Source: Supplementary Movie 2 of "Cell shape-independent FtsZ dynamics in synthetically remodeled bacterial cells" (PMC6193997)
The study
The authors grow live Escherichia coli in micron-sized holes moulded in agarose, so that cells take on altered sizes and shapes, and image the division protein FtsZ in them. Two drugs make the cells shapeable: A22, which disrupts MreB and so the rod shape, and cephalexin, which blocks division by inhibiting FtsI.

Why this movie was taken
It looks at FtsZ over time in cells of different diameter. Cells express FtsZ-GFP in addition to native FtsZ (about 30% of total FtsZ) and are trapped standing upright, so the view is along the cell's long axis onto the division plane. It is a montage of six cells in two rows of three, filmed by structured illumination microscopy (SIM). The lower right cell is untreated; the other five were treated with both drugs. The single GFP signal is shown in false colour, apparently dark blue (weak) through orange to white (strong). 14 frames, printed clock 0 to 91.59 s, about 7 s apart. Scale bar 1 µm.

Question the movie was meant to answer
How is the FtsZ-GFP signal distributed in each cell, does it change over time, and does this differ with cell diameter?

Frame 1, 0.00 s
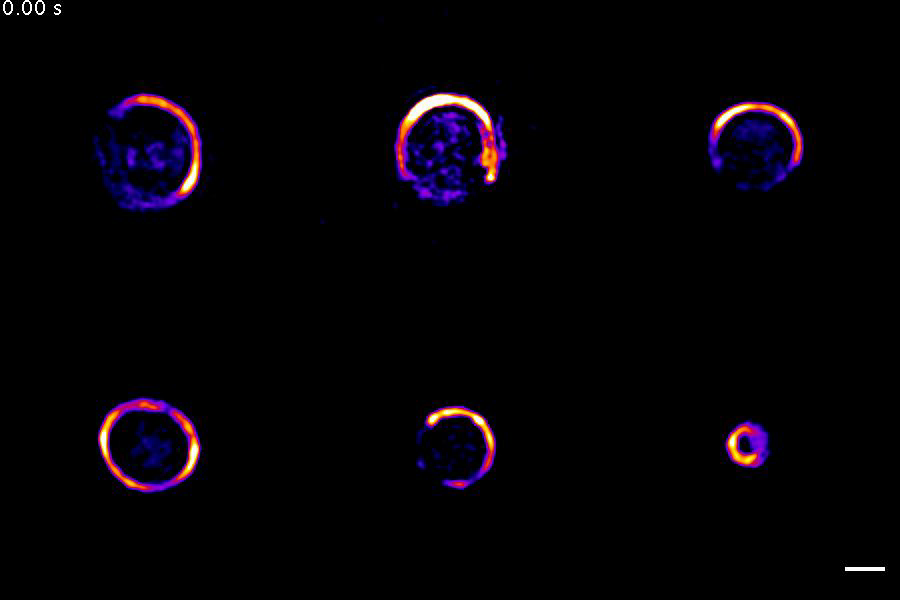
FtsZ, the bacterial tubulin homologue, marks where each of these *E. coli* cells would divide. With GTP bound it polymerises into short filaments, which FtsA and ZipA tether to the inner membrane. The resulting Z-ring recruits the septal wall-building machinery, including FtsI. Filaments turn over through GTP hydrolysis, and in other studies they treadmill around the ring at roughly 20-40 nm/s (mean near 30 nm/s in untreated *E. coli* [PMC9525312]), about 0.2 µm per frame interval here. A22 has let five cells widen, while cephalexin blocks FtsI, so their FtsZ can assemble but septum synthesis should be stalled. The experiment asks whether FtsZ still organises and moves normally around a much longer circumference.

All six cells have already assembled FtsZ at the membrane: FtsZ-GFP forms a thin band at the periphery, about 1.8-2.6 µm across in the treated cells and about 0.8 µm in the untreated one. The band is not uniform. Four treated cells carry open arcs, the lower left cell has a nearly closed ring with dense and sparse stretches, and even the untreated ring is weaker on one side. The gaps could be unoccupied membrane, or ring leaving focus in a tilted cell. Weak interior signal is probably cytoplasmic or out-of-focus FtsZ. One frame cannot reveal movement.

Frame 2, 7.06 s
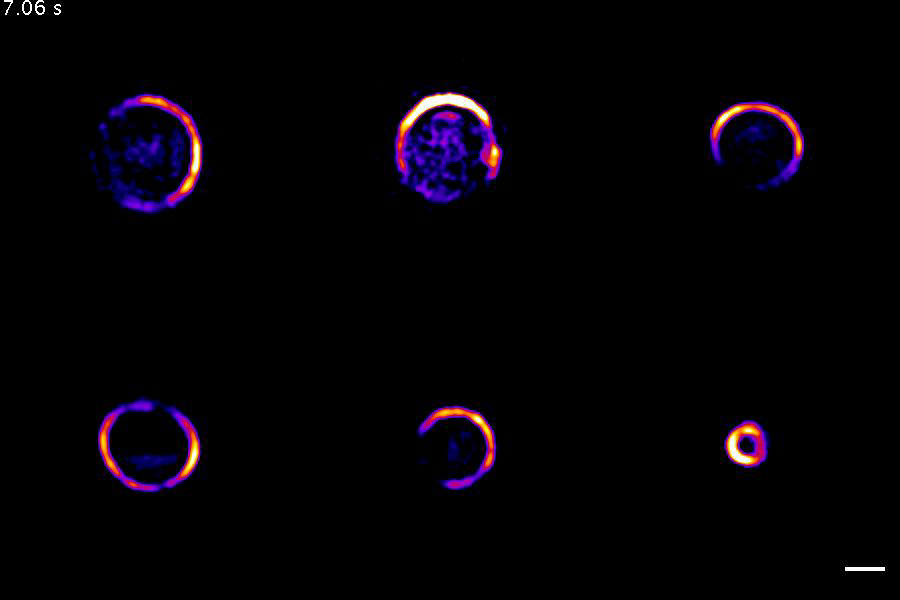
FtsZ is being redistributed within the rings in seconds, while the overall arcs stay in place. In the lower middle cell, the dense end of the arc loses signal and a thinner tip reaches about 0.3 µm further along the membrane. In the upper left cell, the densest stretch no longer sits at the arc's lower end, and a weaker tail extends beyond it by a similar distance. That step is about 40 nm/s, compatible with filaments treadmilling by adding subunits at one end and losing them at the other. One interval cannot establish a direction, though, and focus or bleaching could alter intensities.

Occupancy changes both ways: the lower left ring thins at the top, widening the gap there, while the untreated ring gains FtsZ on its weak side and now looks nearly closed. The dense arc in the upper middle cell barely changes. FtsZ therefore appears dynamic at both diameters, even with FtsI inhibited in the wide cells.

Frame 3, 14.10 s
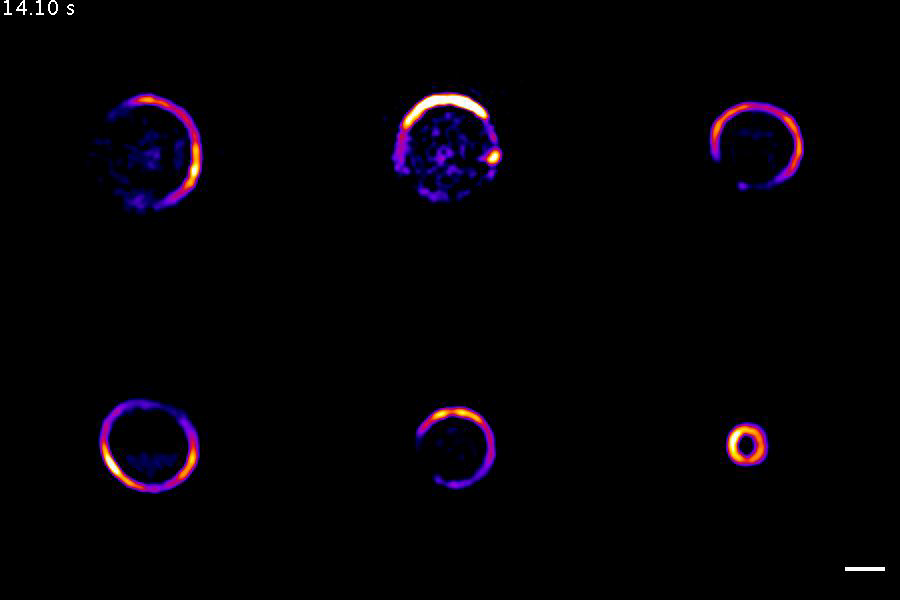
FtsZ is now extending into membrane that looked bare or sparse, while neighbouring stretches thin. In the lower middle cell the weak tip advances again in the same direction, by roughly 0.1-0.2 µm, as the stretch behind it on the right loses FtsZ; two successive steps strengthen the case for treadmilling, though the arc's other end also lengthens slightly. In the upper right cell, faint fragments beyond the right-hand end become a continuous tail that narrows the gap, suggesting that filaments join or grow there.

Not every change is simple extension. The lower left ring's densest left-hand patch now lies about 0.6 µm farther along, perhaps too far for one filament cluster to treadmill in 7 s, so local assembly and loss probably contribute. The upper left cell's weak tail fades. In the upper middle cell the dense arc persists while its flanks thin, leaving a compact focus. The untreated ring is now closed and more even.

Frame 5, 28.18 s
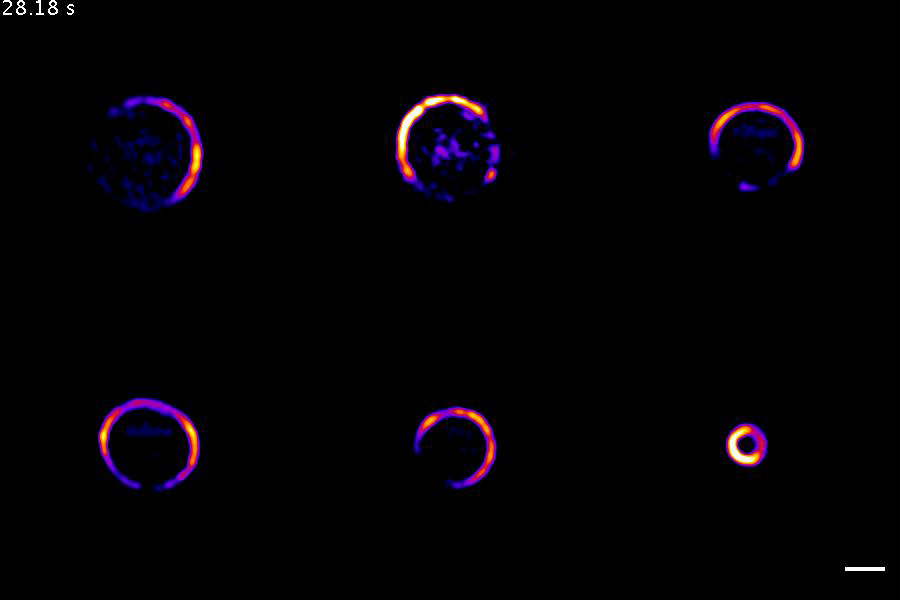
FtsZ keeps turning over, but one large change is too fast for treadmilling. In the lower left cell, sparse and dense sides swap: FtsZ first thins at the top, then within 7 s reappears there as a gap opens at the bottom, half a circumference away. The faint interior signal shifts too, so a tilted ring crossing a changing focal plane explains this better than filament travel.

In the upper middle cell, bright FtsZ spreads about 1.3 µm down the left side, mostly in one interval. Weak signal already there suggests recruitment or joining of existing filaments, although focus could contribute. The compact focus on the right breaks up and dims.

The case for treadmilling in the lower middle cell strengthens. A dense patch near the arc's left end moves about 0.3 µm toward the gap over 14 s (roughly 23 nm/s), and the weak tip ahead of it keeps extending. The arc's opposite end shortens, and its right side thins and then regains FtsZ, so filaments elsewhere are also lost and replaced. The upper right tail failed to bridge its gap and left an isolated fragment. The untreated ring brightens all round, then thins on its right, so both diameters show uneven, changing FtsZ.

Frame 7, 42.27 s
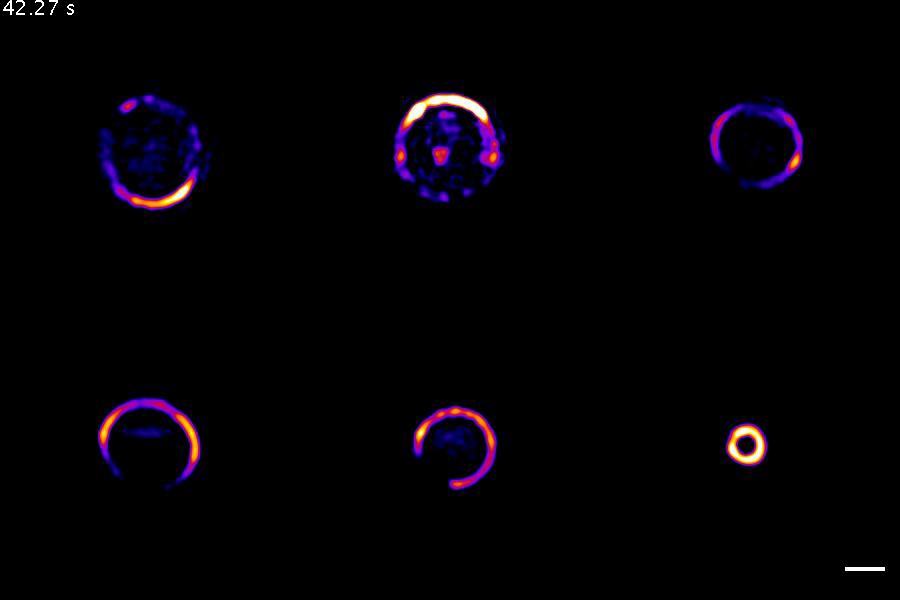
FtsZ is exchanging at the membrane throughout, but the biggest changes again exceed treadmilling speed. In the upper left cell, the dense stretch first shifts toward the arc's lower end as weak FtsZ appears beyond it. Within the next 7 s, FtsZ fills the bottom while about 2 µm of the right side fades. That order resembles directional movement, yet the rate is several times 20-40 nm/s. A tilted ring shifting through focus is more likely, perhaps with some local assembly. The upper right ring similarly thins at the top as weak FtsZ fills much of its lower gap.

In the upper middle cell, the left-hand spread largely reverses while the top arc stays dense, so my suggestion of filaments joining there was probably premature. The central focus is ambiguous and could be out-of-focus FtsZ.

The lower middle arc gives steadier evidence for treadmilling: its leading dense patch moves another 0.4 µm toward the gap over 14 s, about 27 nm/s, and the tip ahead of it extends in step. Its other end also gains about 0.35 µm, so both ends grow without closing the gap. The untreated ring quickly refills its sparse right side, becoming nearly even, consistent with rapid subunit exchange around a short circumference.

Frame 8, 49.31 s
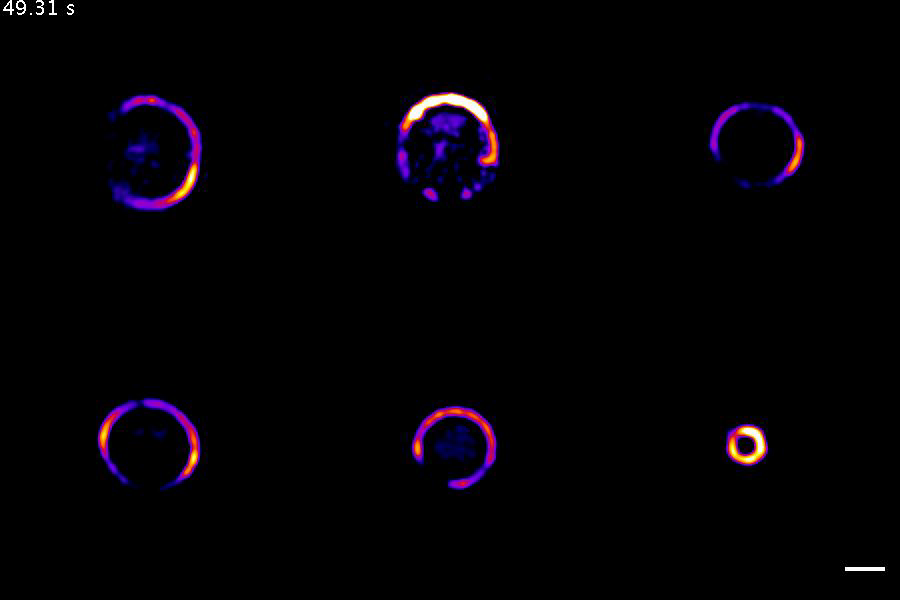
FtsZ has returned to the right side of the upper left cell within 7 s, while the left part of its bottom arc thins. So rapid a reversal strengthens the case for a tilted ring moving through focus: filaments need not have left and rebuilt about 2 µm of arc. The dense lower right patch shifts back with it by almost 0.5 µm, too far for treadmilling in one interval, so its own displacement probably has the same cause.

Smaller changes fit filament turnover better. In the lower middle cell, the leading dense patch moves about 0.4 µm closer to the gap and the tip gains about 0.2 µm. That single patch step is fast, but since 14.10 s the patch has gone about 1.1 µm in 35 s, an average near 30 nm/s, as expected for treadmilling. The lower right stretch thins without breaking. In the lower left ring a narrow break opens at the top, the dense right-hand patch slides about 0.5 µm toward the bottom gap, and weak FtsZ reaches slightly farther into it.

In the upper middle cell, the top arc persists and becomes continuous with FtsZ on the right; the central focus disperses, so it was not a lasting structure. The untreated ring stays closed but thins on its upper left, showing that its evenness was temporary.

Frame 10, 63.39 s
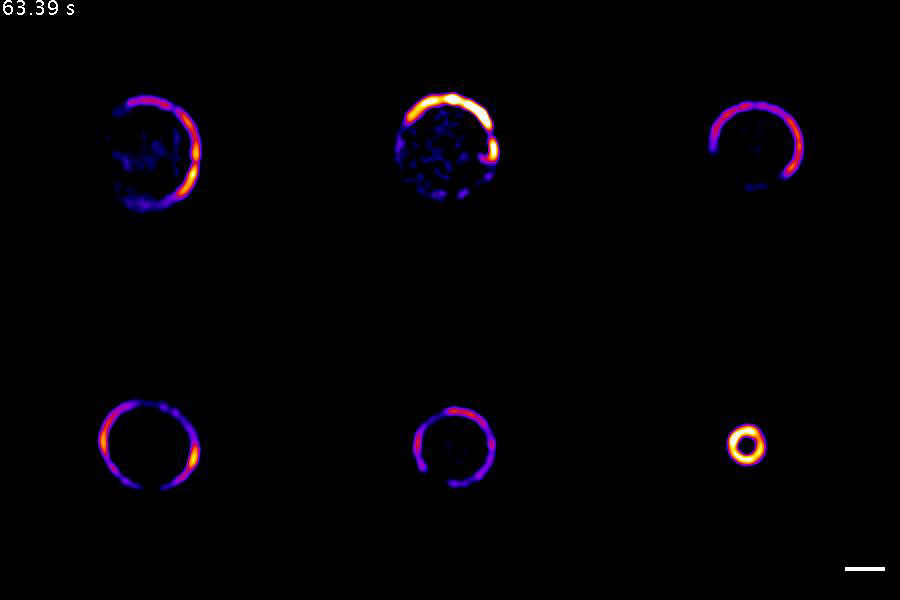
FtsZ is breaking up some continuous arcs into denser segments, while the wide cells keep their gaps. In the upper middle cell, the long-lived top arc becomes beaded and the link to its right-hand stretch thins, leaving a compact patch there. In the upper left cell, FtsZ gains along the right side and resolves into segments as the bottom arc fades. Filaments are probably rebundling and exchanging subunits, but focus could contribute, particularly to the bottom's fading.

The upper right ring refills its top within 7 s while losing most of its weak lower bridge, reversing the earlier change; this favours a tilted ring shifting through focus. In the lower left cell, dense left and right patches persist as the top thins into fragments.

In the lower middle cell, the left tip advances about 0.2 µm while the upper left thins, still compatible with treadmilling, although the whole arc dims. The untreated ring stays closed, but its weaker part moves from upper left to right. At this sampling, neither its direction nor its speed can be determined.

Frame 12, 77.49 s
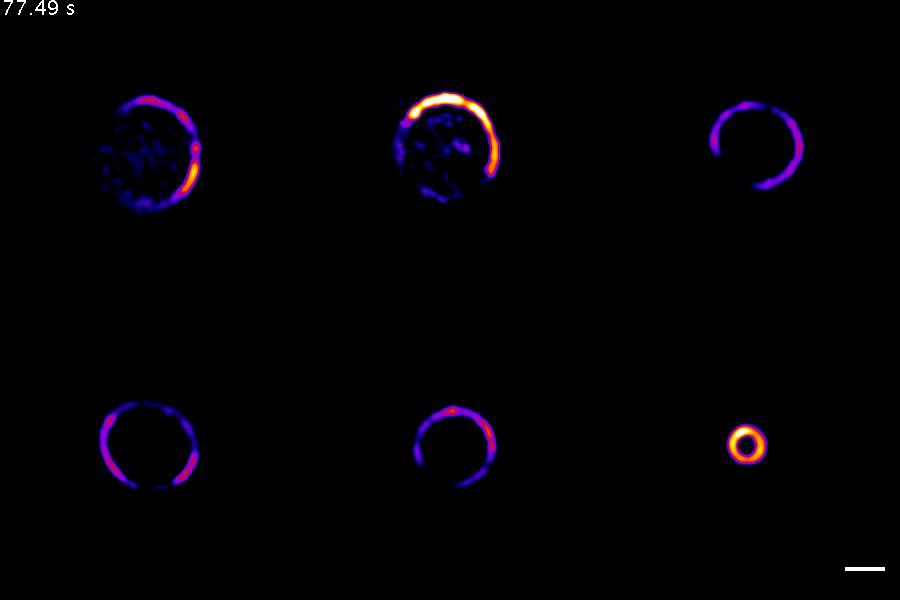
FtsZ reconnects a ring that had looked broken, and one filament end grows at a plausible treadmilling rate. In the upper middle cell, the top arc rejoins the compact right-hand patch, and this end then reaches about 0.3 µm farther along the membrane over 14 s (roughly 20 nm/s). The arc's other end thins first but partly recovers, so net travel is not proven, and the earlier beading was temporary.

In the upper right cell, a faint front of FtsZ reaches about 0.7 µm into the lower gap within 7 s and then nearly stops, while denser FtsZ fills in behind it over the next 7 s. This suggests joining of the weak fragment already there, or a focus shift. In the lower left cell, FtsZ density shifts downward on both sides, fitting either opposing treadmilling or tilt.

The lower middle cell's left tip dims and shortens by about 0.2 µm, so its long advance toward the gap has stalled, although the dense patch behind it stays near its most advanced position until it fades. The upper left cell keeps its lower right patch while neighbouring FtsZ thins. The untreated ring stays closed as its densest part changes position. Several rings dim, so bleaching probably contributes.

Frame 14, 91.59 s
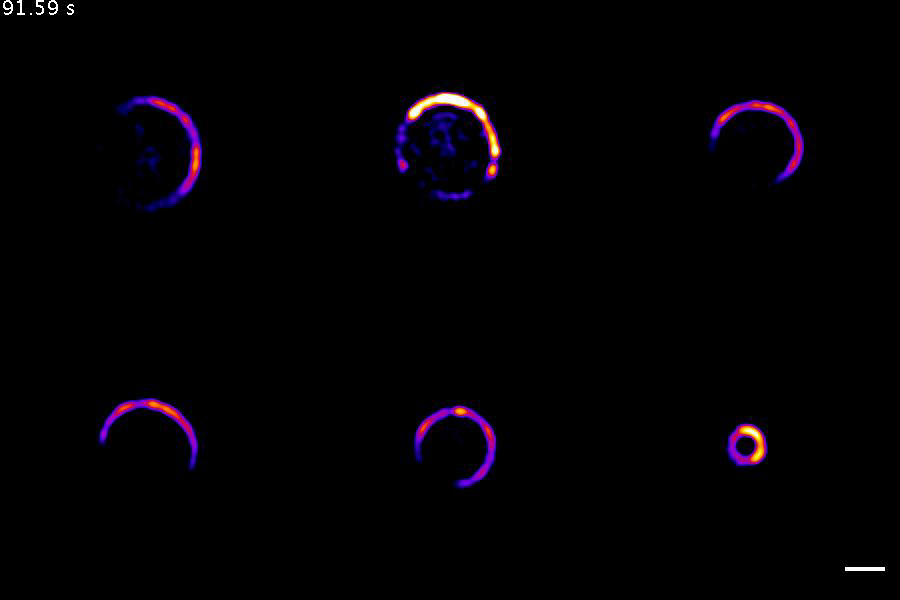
FtsZ keeps redistributing to the end, but the largest changes again outrun treadmilling. In the lower left cell, the whole ring first weakens, then dense FtsZ returns across the top as the bottom half disappears, repeating the earlier swap in the same direction. The upper left cell's bottom arc fills while its right side fades, then both reverse within 7 s. Tilted rings moving through focus remain the likelier cause. Most wide rings end at about a third to just over half of their starting signal, so bleaching probably contributes to the overall decline, while rebrightening of several rings in the last interval points to focus as well.

In the upper middle cell, FtsZ persists in the top arc, but its right end pinches into a separate patch, probably through local filament loss. The upper right tail retreats, reopening its gap. The lower middle arc's left arm shortens by about 0.5 µm, then brightens and regrows part of that distance without closing the gap.

The untreated ring stays closed while its density shifts to the right, leaving the left side weak. FtsZ is therefore dynamic at both diameters; wide cells mostly show open arcs, though width and drug effects cannot be separated here. No ring visibly constricts.

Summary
FtsZ filaments, tethered to the inner membrane by FtsA and ZipA, form the ring that organises septal wall synthesis. GTP hydrolysis keeps them turning over, and in other studies they treadmill at about 20-40 nm/s. At 0 s all six cells have already assembled FtsZ at the membrane: mostly open arcs in the drug-widened cells (about 1.8-2.6 µm across) and an uneven ring in the untreated one (about 0.8 µm). By 14 s the untreated ring is closed, and its dense part keeps changing position until 91.59 s. In the wide cells, arc ends extend and retreat while long-lived arcs and gaps remain. The clearest directional movement is in the lower middle cell, where a dense patch travels about 1.1 µm toward the gap between 14.10 and 49.31 s, near 30 nm/s; the tip ahead advances until about 63 s, then shortens. The upper middle cell keeps its dense top arc throughout, and its right end grows at roughly 20 nm/s between 63 and 77 s. The lower left ring swaps sparse and dense sides around 28 s, and again in the same direction at the end, faster than treadmilling allows; a tilted ring moving through focus probably explains this. No ring visibly constricts, which fits FtsI inhibition in the treated cells but could also reflect the short recording.

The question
The movie answers this partly. FtsZ-GFP is unevenly distributed around the periphery and changes within one 7 s interval in every cell, so it is dynamic at both small and large diameter. The wide cells mostly carry arcs with persistent gaps (0, 42.27 and 91.59 s), although the lower left ring is at times nearly closed. Width alone need not open gaps: other films from the paper, at lower resolution, include nearly continuous FtsZ rings in even larger square-shaped cells. The untreated ring stays closed from 14.10 s, with its density shifting right by 91.59 s. Its pattern is largely reshuffled within one or two frames, whereas wide cells usually keep much of theirs. That is expected if filaments move at similar speed around a shorter circumference, but it does not prove it. Whether speed depends on diameter is not resolved: only the wide cells give trackable patches, sampling is too coarse for the small ring, and focus changes add apparent motion. With one untreated cell, width and drug effects are inseparable.

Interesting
The upper middle cell holds a dense FtsZ arc in one place for 92 s. FtsZ in ordinary rings exchanges with a half-time of about 10-30 s in other work [PMC4388696], so this could be a stable bundle or a steady site of recruitment. Another film in the paper shows a bright, immobile FtsZ spot in a wide cell, so static accumulations do occur. I am confident the arc persists, not why, and display saturation may hide internal movement. FRAP or single-molecule tracking would separate the two.

The lower middle cell keeps a gap at its lower left although both ends move. FtsZ may be too scarce to cover a longer circumference, or the ring may leave focus there. I am moderately sure the gap is real. Z-stacks with a membrane dye, plus titrated FtsZ expression, would test this.

The lower middle patch moves at an ordinary treadmilling rate in a cell where cephalexin should block FtsI, suggesting that FtsZ motion does not need septal synthesis. I am fairly confident in the movement, less in the inference: it is one patch, and the movie does not report septal synthesis. Faster imaging with kymographs, with and without cephalexin and in GTPase-deficient FtsZ mutants, would test it.

